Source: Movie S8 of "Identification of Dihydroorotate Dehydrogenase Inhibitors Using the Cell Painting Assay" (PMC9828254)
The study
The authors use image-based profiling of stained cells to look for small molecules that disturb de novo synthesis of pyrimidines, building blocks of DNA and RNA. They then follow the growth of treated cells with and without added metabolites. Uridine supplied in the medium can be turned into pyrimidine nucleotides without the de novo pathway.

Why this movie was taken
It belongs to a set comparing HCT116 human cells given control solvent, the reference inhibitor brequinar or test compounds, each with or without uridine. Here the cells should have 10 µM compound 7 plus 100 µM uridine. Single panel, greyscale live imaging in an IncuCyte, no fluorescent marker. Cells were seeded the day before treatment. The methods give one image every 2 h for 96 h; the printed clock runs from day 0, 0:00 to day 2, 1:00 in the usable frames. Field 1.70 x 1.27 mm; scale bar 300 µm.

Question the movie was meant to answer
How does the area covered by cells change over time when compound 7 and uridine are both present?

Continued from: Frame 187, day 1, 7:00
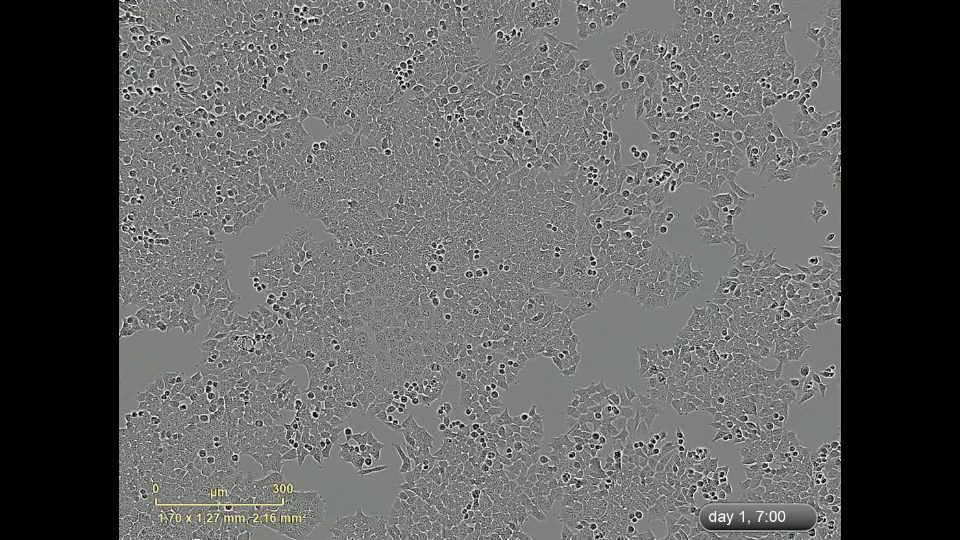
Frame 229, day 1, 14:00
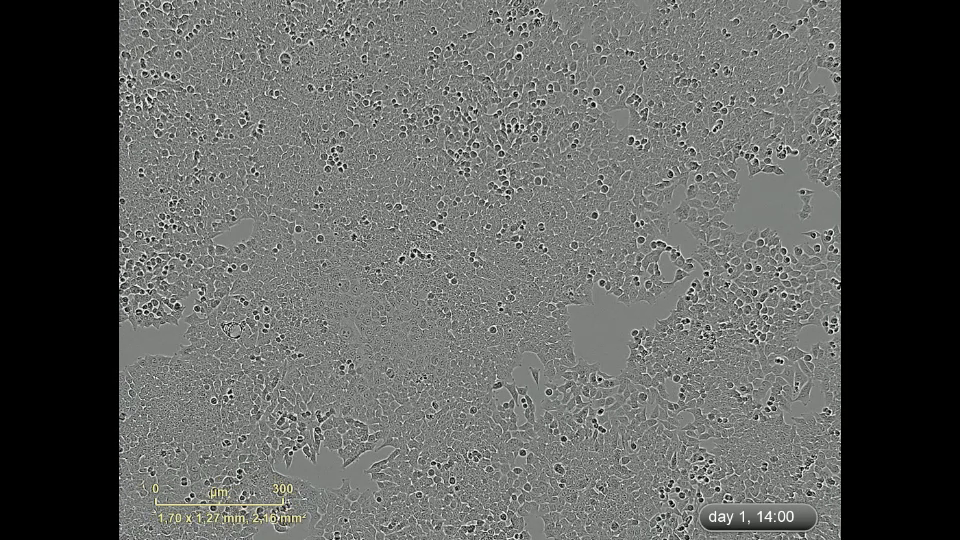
The epithelium is nearing confluence by 38 hours, with advancing margins sealing narrow gaps faster than wide ones. The cleft between the upper-left sheets shrinks to a small slit. The right-hand island joins the sheet below it as spread, pointed cells fill the space between them, and the channel above its left side, still open at 12:00, is bridged by 14:00 around a small hole edged with rounded cells. Opposing margins have little distance to cover there, and new cadherin contacts probably stabilise each meeting.

The larger gap beside that island closes more slowly; its right-hand margin hardly advances where rounded cells persist, perhaps because they lack flat protrusions. The spindle-shaped group near the right edge spreads and joins the island, supporting temporary retraction.

Densely packed sheets and scattered round pairs suggest that division continues, consistent with uridine salvage though not proof. From here, coverage will increasingly underestimate proliferation, because limited space, not nucleotide supply, can produce a plateau.

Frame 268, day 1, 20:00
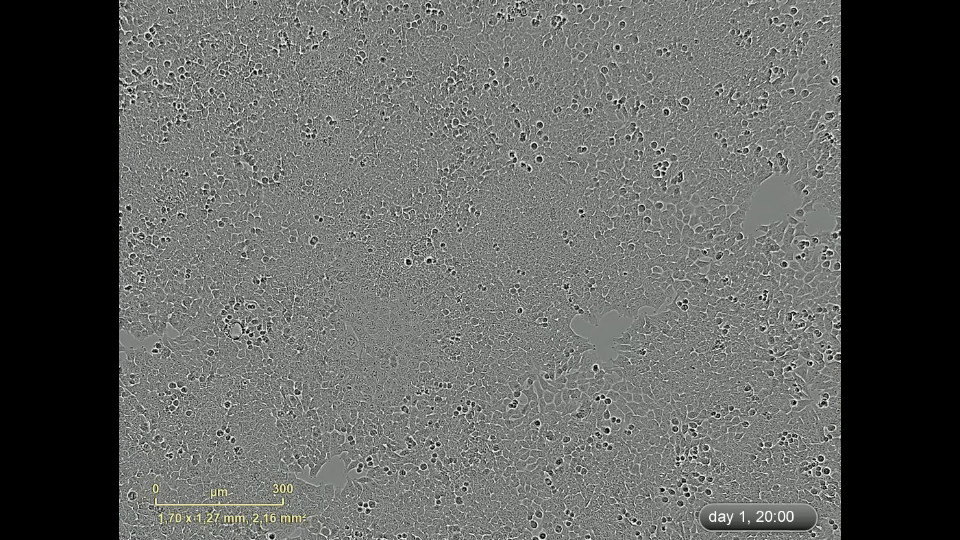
The epithelium is sealing its last openings, so space, rather than nucleotide supply, is becoming the likely limit on coverage. The ring-edged hole and the gap near the lower centre close as rounded cells flatten and margins meet. The central gap shrinks largely from its upper margin, those at the left edge and lower left narrow, and cells in the right-hand gap connect with the sheet, splitting off a small opening.

Closure is not one-way. The slit in the upper-left sheet seals by about 17:00, while a hole opens just beside it, bordered by rounded cells, then closes by 20:00. Local retraction or tension probably pulled contacts apart, before neighbours spread back. Above it, rounded cells gather into arcs at about 18:00, and only some have flattened two hours later. The granular body persists, now largely a clear, round compartment with a granular rim and ringed by rounded cells that may be unhealthy.

Tight packing without obvious thinning suggests cells were added through 44 hours, consistent with uridine salvage, though weak inhibition remains possible.

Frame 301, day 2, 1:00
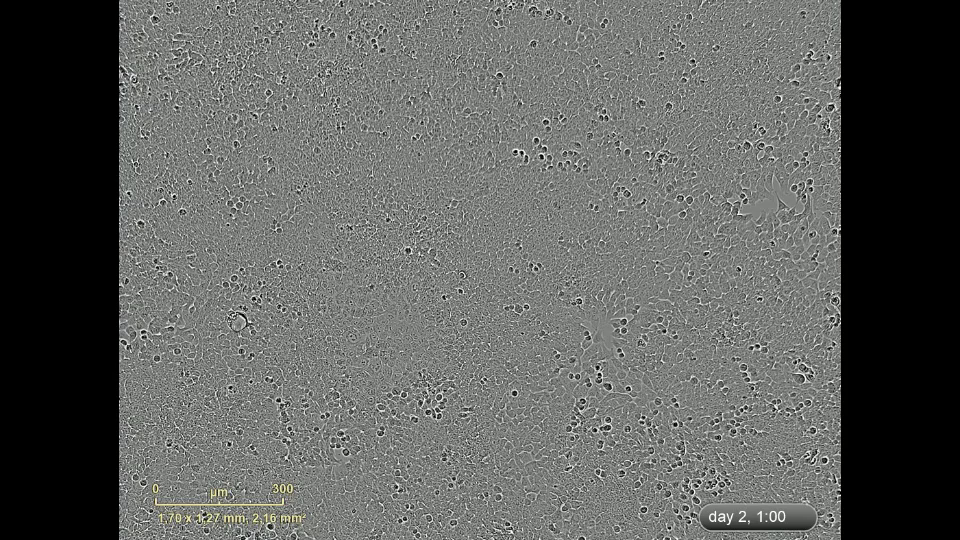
The epithelium has become almost completely confluent, and its last openings are closing as bordering cells spread into them. The left-edge gap is largely sealed by 23:00. The central gap narrows first to a small cleft, then to a small star-shaped patch ringed by stretched, radially pointed cells. The right-hand opening, the widest, lags, but spindle-shaped and pointed cells extend into it and leave only fragments. These shapes fit protrusive crawling better than a contracting purse-string, though tension may contribute.

Most rounded cells around the persistent body flatten or disperse, weakening my suspicion that they were unhealthy. The body's clear compartment has swollen to roughly 35-40 µm, with its granules pushed to one side, so it is probably a growing vacuole or fluid-filled pocket rather than inert debris. New rounded clusters at the lower centre and upper right of centre probably mix mitoses with loosely attached cells.

At 49 hours, coverage has risen from a quarter to near saturation, so these conditions permit robust growth. That fits salvage rescue, but only the matched culture without uridine can distinguish rescue from weak inhibition.

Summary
HCT116 cells grow as adherent islands that enlarge by division and by spreading. Compound 7 probably limits de novo pyrimidine synthesis. Salvage of supplied uridine to UMP would bypass that limit, though this movie shows only growth, not metabolism.

At 0:00 the cells form separate groups, some rounded and some spread. By 9:00 many cells have rounded and flattened again; round pairs that rejoin sheets are probably new daughters, and the islands have broadened modestly. By 22:00 neighbouring islands have joined into broad sheets without obvious thinning, so cell number has probably risen. By day 1, 4:00 sheets cover four fifths of the substrate. Advancing margins then meet and seal, narrow gaps generally faster than wide ones, probably through protrusion and new cell-cell adhesion. By day 2, 1:00 the epithelium is nearly confluent, with small openings bordered by stretched cells. No widespread death or detachment appears.

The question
Covered area rises throughout. On the substrate that stays in view it is about 25% at 0:00, 34% at 9:00, 64% at 22:00, 80% at day 1, 4:00, 95% at day 1, 14:00 and nearly all by day 2, 1:00. Field drift therefore does not create the gain. Area doubles in about 16 printed hours at first; the final slowing probably reflects lack of space. The printed hourly clock, shared by the companion films, conflicts with the stated 2 h interval; rounded cells giving way to daughters within an hour or two fits the printed clock.

It answers rescue only partly. Of five companion films, three approach confluence and two slow and flatten near 45-50% covered, with rounded cells becoming scarce. Those two first keep expanding for more than a day, so early growth alone is weak evidence, but over 49 h this culture follows the growing ones, as if its clock began about a day later. Treatment identity is less certain than file order suggests: the first-numbered film stalls, which a solvent control should not. Growth here fits uridine salvage, but weak inhibition, or another growing condition, would look similar.

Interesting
1. Groups of cells round together and respread, as along the large island's upper margin around 10:00. This could combine related cells dividing together with transient retraction. Small dark rounded bodies stay at roughly 450-650 in the field here, but fall to about 90-100 in the stalled companions, so much of the rounding is probably tied to proliferation. Reversibility is fairly certain; the cause is not. A histone reporter with lineage tracking, in all treatments, would separate them.

2. The large island keeps flatter cells with lower relief than its neighbours, still recognisable at day 1, 4:00, and perhaps as a smoother patch at the end. It could be a clone with heritably stronger spreading or adhesion, or simply older, established sheet. I am moderately sure of the difference, not of heritability. Subcloning and staining for E-cadherin and focal adhesions would test it.

3. One granular body in a left-hand island is present from 0:00. A clear compartment opens inside it at about day 1, 0:00-1:00 and swells to roughly 35-40 µm. Growth makes inert debris unlikely; it could be a vacuolated cell, a cell engulfed by a neighbour or a fluid-filled space. Confidence in its identity is low; membrane and viability dyes with confocal sections would distinguish these.

